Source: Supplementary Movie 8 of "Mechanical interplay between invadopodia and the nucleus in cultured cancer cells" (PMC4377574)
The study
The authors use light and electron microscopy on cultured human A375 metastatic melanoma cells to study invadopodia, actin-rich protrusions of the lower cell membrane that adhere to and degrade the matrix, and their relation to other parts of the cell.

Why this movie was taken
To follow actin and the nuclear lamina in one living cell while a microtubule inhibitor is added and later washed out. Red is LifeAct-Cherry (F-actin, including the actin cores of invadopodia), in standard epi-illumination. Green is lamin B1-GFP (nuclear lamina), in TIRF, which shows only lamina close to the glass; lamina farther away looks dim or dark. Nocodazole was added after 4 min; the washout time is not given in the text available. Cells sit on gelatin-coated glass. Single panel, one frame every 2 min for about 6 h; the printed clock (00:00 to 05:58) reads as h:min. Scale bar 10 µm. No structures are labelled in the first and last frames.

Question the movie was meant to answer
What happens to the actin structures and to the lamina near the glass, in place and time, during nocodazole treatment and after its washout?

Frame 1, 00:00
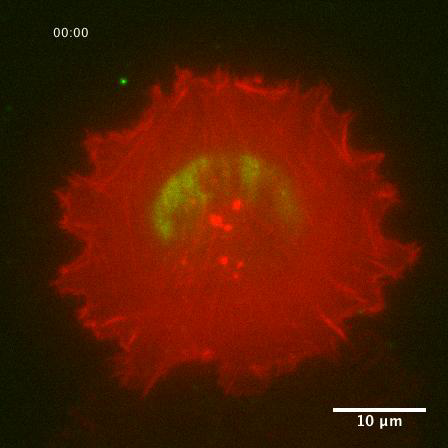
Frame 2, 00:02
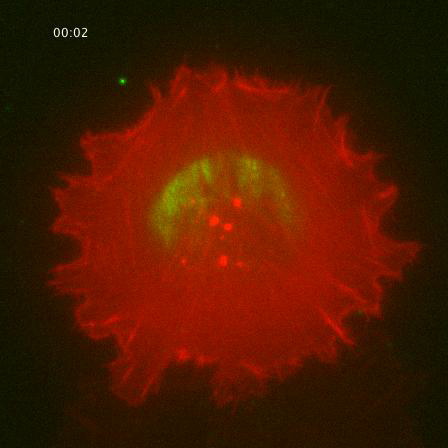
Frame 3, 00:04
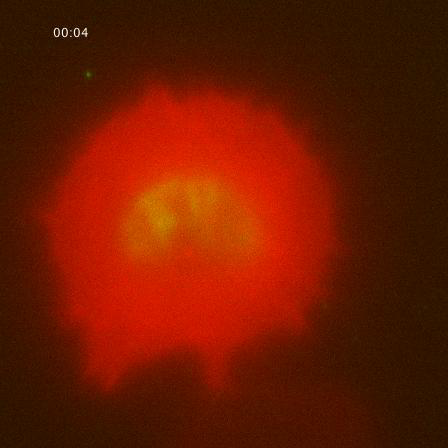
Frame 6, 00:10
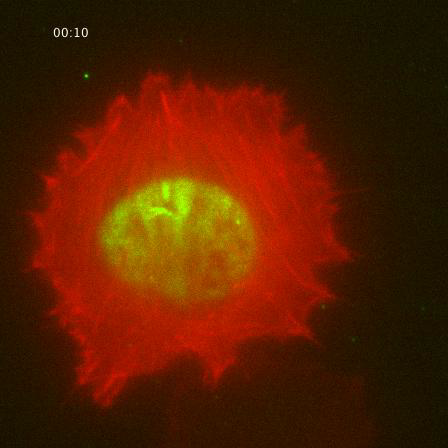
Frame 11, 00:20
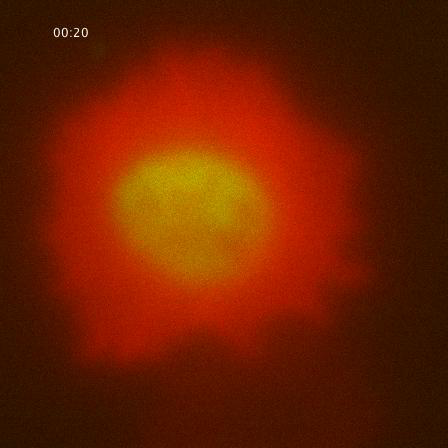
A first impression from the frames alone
Actin cores re-form for six hours at the same spots of glass, so site identity outlasts the actin. The particle on the glass serves as a fixed reference. By eye, the lower core lies at the same offset from it at 00:00, 00:26, 00:48 and 05:58. The upper pair returns to its pre-drug offsets at 00:26, fades around 01:34 and returns again by 01:58. Between these episodes actin at the sites is weak or undetectable, and the nucleus slides and turns independently. Matrix degradation by invadopodia is established, so a pit in the gelatin, a residual adhesion ring or a scaffold patch could template reassembly (inference). Repeated reuse through drug loss and through spontaneous loss is the strongest lead in this movie.

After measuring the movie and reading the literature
Some invasive actin feet return to old spots
In the one melanoma cell filmed, a microtubule drug nearly erased nine invasive actin "feet" under the nucleus, and after the inferred washout three came back strongly within about a quarter of a micrometre of where they had stood, four came back weakly or briefly and two did not, while the nucleus moved independently.

What could not be tested comes first. There is one cell and one washout, no gelatin, scaffold, adhesion or protease channel, and no other washout movie. The cause is therefore untested, and the result applies to this cell only.

Invadopodia are actin-rich feet that melanoma cells press into the matrix. The first reader proposed that here they keep returning to the same spots of glass. I aligned all frames to the particle on the coverslip; fainter particles confirm this to about 1-2 pixels.

The positional claim holds. Three of nine sites return strongly, 0.09-0.25 µm from their pre-drug positions; four return weakly or briefly and two never. They scatter by under a pixel on the glass, within a small search window, and by 16-27 pixels relative to the nucleus. Without that window, all six round foci in the hour after the inferred washout, and all four about two hours into the movie, lie on pre-drug sites; random shifts never match this. A lower threshold adds a few weak off-site foci, and single-frame detections match less well, only 3 of 48 late in the movie. Site c is still in use at 05:58.

The claim of repeated loss and rebuilding is weaker. Soon after nocodazole the cores fall close to background in focused frames. Only c stays below noise without a break, for about ten minutes. Signal at a and b is detectable again from 00:10, partly confused by a lamin fold at a, and b and c are rising at 00:18, before the 00:20 blur that I infer marks washout. The loss at 01:34 is mainly a dimming: a drops below detection in three single frames, c in none.

Movie 7, without washout, shows cores surviving nocodazole for nearly three hours in much the same place. It cannot test reuse but fits incomplete disassembly. The paper's text, by contrast, says cores effectively vanish within two minutes.

The simplest account, about 0.6, is that a local remnant survives: some actin, a scaffold, an adhesion ring or protease-rich membrane. A gelatin pit remains possible and cannot be separated from a stationary ventral membrane.

The paper says new invadopodia were 'not always coinciding' with old ones, and Supplementary Fig. 6 shows unregistered panels. What is added is the registered measurement. A podosome paper whose title names memory devices for re-emergence exists, but I could not open it. This is a possible new case of a known kind. The decisive test is registered imaging with Tks5, MT1-MMP and fluorescent gelatin, with and without a protease inhibitor, in several cells.

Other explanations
1. Gelatin pit or other matrix mark. For: glass-fixed position, six-hour reuse at c. Against: cells had 1-2 h on gelatin before imaging, some sites stay silent; gelatin not imaged, and glass and immobile ventral cortex cannot be separated. Untested; about 0.25.
2. No true disassembly: cores only shrink. For: residual signal at a and b, Movie 7. Against: c and minor sites at noise in focused frames. This is a form of the best explanation for a and b, and may be the whole account there (about 0.45, inside the 0.6).
3. Nucleus or lamina sets position. Against: scatter in the nuclear frame is about 30-fold larger, with the search-window caveat. About 0.05; the nucleus may still affect core strength.
4. Debris, defocus or chance. Against: loss in focused frames, flat sharpness, random shifts. Below 0.05.
5. Green bleed. Explains some drifting red dots and part of a during the drug; not a-c after washout. Below 0.03.

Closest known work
OPENED: PMC4377574 (source) is the nearest: same movie, says new invadopodia do 'not always' coincide with old ones; what is left is the registered site-by-site measurement. PMC8130409 (review, passages read): cites podosome memory; no invadopodial reuse after microtubule loss in the passages read. PMC6814785 (passages searched): no washout reuse found; its abstract says MT1-MMP directs invadopodia assembly independently of proteolysis. PMC10006204, PMC10049710, PMC12364889, PMC7093154 (searched): nothing on site memory found.
NOT OPENED: PMC4828691 (El Azzouzi 2016), unavailable; known only by its title, 'Metalloproteinase MT1-MMP islets act as memory devices for podosome reemergence'. Probably the closest result; same idea in podosomes. Differences (cell type, drug, duration) are from memory and unverified.

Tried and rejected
First particle tracker lost the particle and was discarded; seeded tracking used, frames 9-10 corrected, frame 11 blurred. Rejected: full loss and re-formation at 01:34-01:58. Not upheld: full loss through the drug at a and b. Tested and disfavoured: defocus, debris, chance, nuclear templating. Apparent new sites: several are lamin bleed or fibre segments, a few weak ones are unexplained. Movie 7 compared in raw coordinates only. Not run: gelatin, scaffold or inhibitor tests (no such data).

